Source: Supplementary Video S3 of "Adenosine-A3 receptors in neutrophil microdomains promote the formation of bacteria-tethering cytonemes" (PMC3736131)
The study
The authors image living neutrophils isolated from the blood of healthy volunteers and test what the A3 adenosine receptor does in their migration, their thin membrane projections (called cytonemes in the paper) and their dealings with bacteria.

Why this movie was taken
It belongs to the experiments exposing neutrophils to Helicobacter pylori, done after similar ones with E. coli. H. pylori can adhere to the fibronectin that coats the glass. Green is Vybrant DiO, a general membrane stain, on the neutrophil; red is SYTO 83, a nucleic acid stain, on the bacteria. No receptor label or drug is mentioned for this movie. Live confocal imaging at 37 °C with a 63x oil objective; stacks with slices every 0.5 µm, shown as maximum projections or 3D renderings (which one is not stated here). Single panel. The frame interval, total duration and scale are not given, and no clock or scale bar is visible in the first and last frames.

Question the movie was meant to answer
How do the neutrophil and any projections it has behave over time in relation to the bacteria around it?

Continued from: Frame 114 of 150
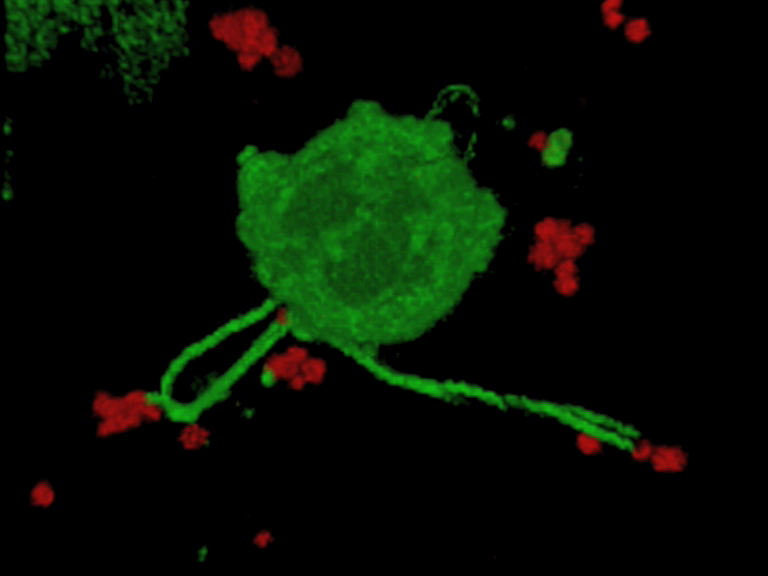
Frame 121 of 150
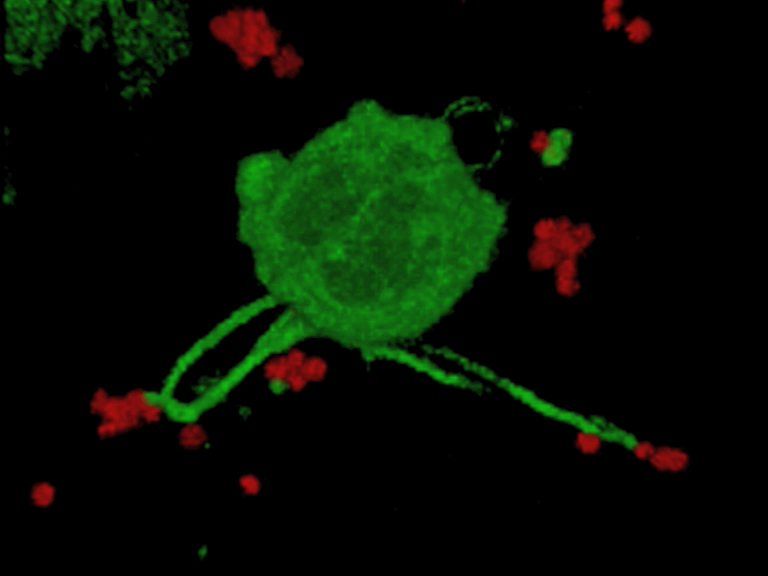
The neutrophil has spread membrane at the loop's base, where a bacterium sat, so this is the first place where uptake is plausible, though not shown. The near limb's narrow root has broadened into a wedge continuous with the body, and the SYTO 83 signal at the margin has almost vanished, leaving only a faint trace at its inner edge. The membrane may be wrapping the microbe as in early phagocytosis, which is normally driven by actin. The bacterium could equally have drifted away or be hidden behind bright membrane, and the signal has come and gone here before. The wedge also brings the cell's edge up to the loose clump, which itself has barely moved, so here the cell closed the gap.

The shorter extension has split into two offset segments rooted at different points on the body. A sideways swing during the stack or two separating strands would explain this. Its tip still meets the same bacterium, again as if held. The loop's contact with the anchored cluster persists.

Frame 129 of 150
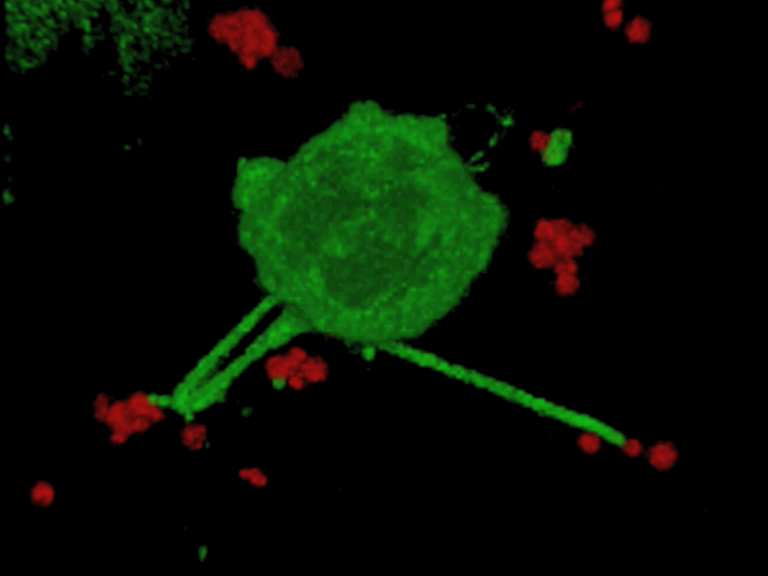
The neutrophil's extensions are pulling slightly straighter and tighter, and bacteria at both contacts now move with them. The shorter extension is again one straight cord with a single root, so its split was a sideways swing during the stack; the small knob beside it is separate. Its tip has drawn back a little toward the body, and the bacterium it meets has moved about as far, with the next one following less. The fixed single bacterium beside them has not moved, so adhesion and a gentle pull are likely, whether from shortening or tilt.

The main loop's limbs have closed together and its far end has backed off the large cluster, leaving a short membrane bridge. The cluster has held almost still until now, but it shifts slightly toward the loop and its free lower end swings round, while other anchored bacteria stay put. The bridge is therefore probably tugging it, or part of the cluster has come loose; the tether itself holds. A tiny stub now points to the single bacterium beside the loop's end.

The wedge at the loop's base persists, but the bacterial trace there is gone. A very faint SYTO 83 speck lies farther along the body margin, facing the loose clump, and no clear signal lies inside the body. Uptake therefore remains unsupported, and the loose clump was not taken in.

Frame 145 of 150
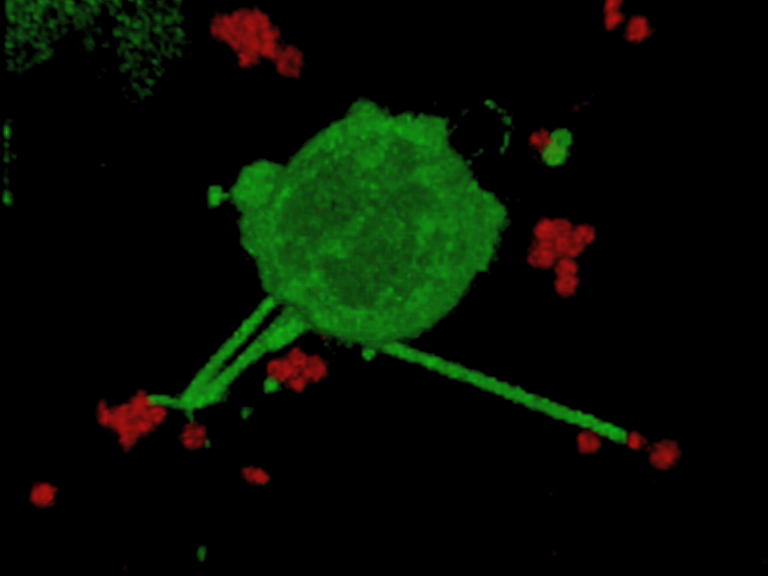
The neutrophil's main loop keeps its distance from its bacterial contacts, and the contacts draw out rather than let go. The short bridge to the large H. pylori cluster has become one continuous thread, while the stub toward the single bacterium has become finer. This fits membrane pulled out from adhesion points as the loop shortens or tilts. The cluster keeps turning and has moved a few percent of the body's diameter since the loop closed, with its bridged edge toward the loop, while neighbouring single bacteria hold still. A pull through the thread is likely, but loosening from the glass or a push from the medium could contribute.

At the shorter extension, tip and bacterium shift sideways slightly together while the fixed single bacterium stays still, again favouring adhesion. The wedge now looks more like a swelling along the loop's near limb, as if membrane were shifting outward, which weakens my early-phagocytosis reading. The faint bacterial speck stays on the body margin facing the loose clump, away from the former contact at the loop's base, so it does not show that microbe being taken in.

A beaded piece of membrane appeared along one lobe of the body and now stands off it as a knob on a short neck. Its sudden arrival and turning suggest a scrap that stuck there, though a new extension remains possible.

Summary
The neutrophil works from a stationary body, meeting H. pylori through flexible DiO-stained strands rather than by crawling. Known cytonemes are tubulovesicular membrane extensions that bind bacteria at a distance, and these strands look consistent with them. Times are frame numbers, as no interval is given. The 150 frames hold only 20 distinct stacks, each repeated for seven or eight frames, so paths between stacks are unseen.

Frames 1–46 show frayed, looping strands that swing widely and touch bacteria briefly, while fine threads join the main loop to a large anchored cluster. The shorter extension's reach beyond the body more than triples, from about a quarter of the body's diameter at 1 to over four-fifths at 61. It then changes little, so it probably grew or unfolded first and anchored later. From 54 to 114, loose clumps approach the body and leave repeatedly, without a proven tether. The loop swings against the anchored cluster by 69, and the shorter extension settles with its end at or near the same bacterium while its middle flexes. By 129–145 both strands are straighter, the loop has closed and backed off, its bridge to the cluster is a thread, and the cluster itself begins to turn and shift. The body keeps its size and lobed outline. These late changes suggest rising tension, though tilt could contribute.

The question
The movie answers this partly. The neutrophil stays in place and keeps long-lasting contacts through its extensions. The best evidence is the loop's contact with the large cluster throughout, by visible threads when a gap opens (24–61, 129–145), and the shorter extension's tip moving with its bacterium while a nearby single one stays still (129, 145). The large cluster held almost still until 121, then shifted by about 4% of the body's diameter as the bridge formed, while other fixed bacteria did not. This is the only sign of a pull on anchored bacteria. An earlier clump also moved with the shorter extension (46, 61), but less consistently.

Delivery to the body is not shown: approaches at 54 and 84 reversed, and the clump at 99–145 lingered without a visible tether. A companion movie of this paper with rod-shaped bacteria shows what delivery would look like: a strand shortens with bacteria at its tip until they reach the body. Uptake is not shown here either, despite the suggestive wedge at 121. A review argues that bacteria bound by cytonemes are usually not phagocytosed but shed with the strand (PMC7014225), which would fit, but strand shedding with bacteria is not seen. The movie cannot test A3 receptor function, since no receptor label or drug is mentioned.

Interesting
The strands change from loose and frayed to straight and smooth (31, 99, 145). They may shorten or come under tension once anchored. I am moderately confident of the straightening but not of its cause. The late turning of the large cluster makes tension more plausible. Faster volumetric imaging, laser cutting to look for recoil, and actin or myosin inhibition would test it.

The main loop is rooted at two points, and its limbs close together (69, 145). It could be one looped strand or two joined at their ends by adhesion. I am unsure which; super-resolution or correlative electron microscopy would tell.

Membrane pieces travel with a loose clump (69–145), probably neutrophil membrane shed onto bacteria, though dye transfer is possible. Neutrophil-specific surface markers and dye-only controls would test this. A granular patch beside one bacterium fades to two round bodies that were already present and do not brighten, so it does not clearly compact. Over the same time the centre of the cell dims by about a fifth while its rim does not, and a neighbouring cell's membrane fades. A gradual change in which depths are imaged could explain all three; the darker centre may then be the nucleus, but flattening or membrane redistribution is possible. Side views of the stacks would decide.

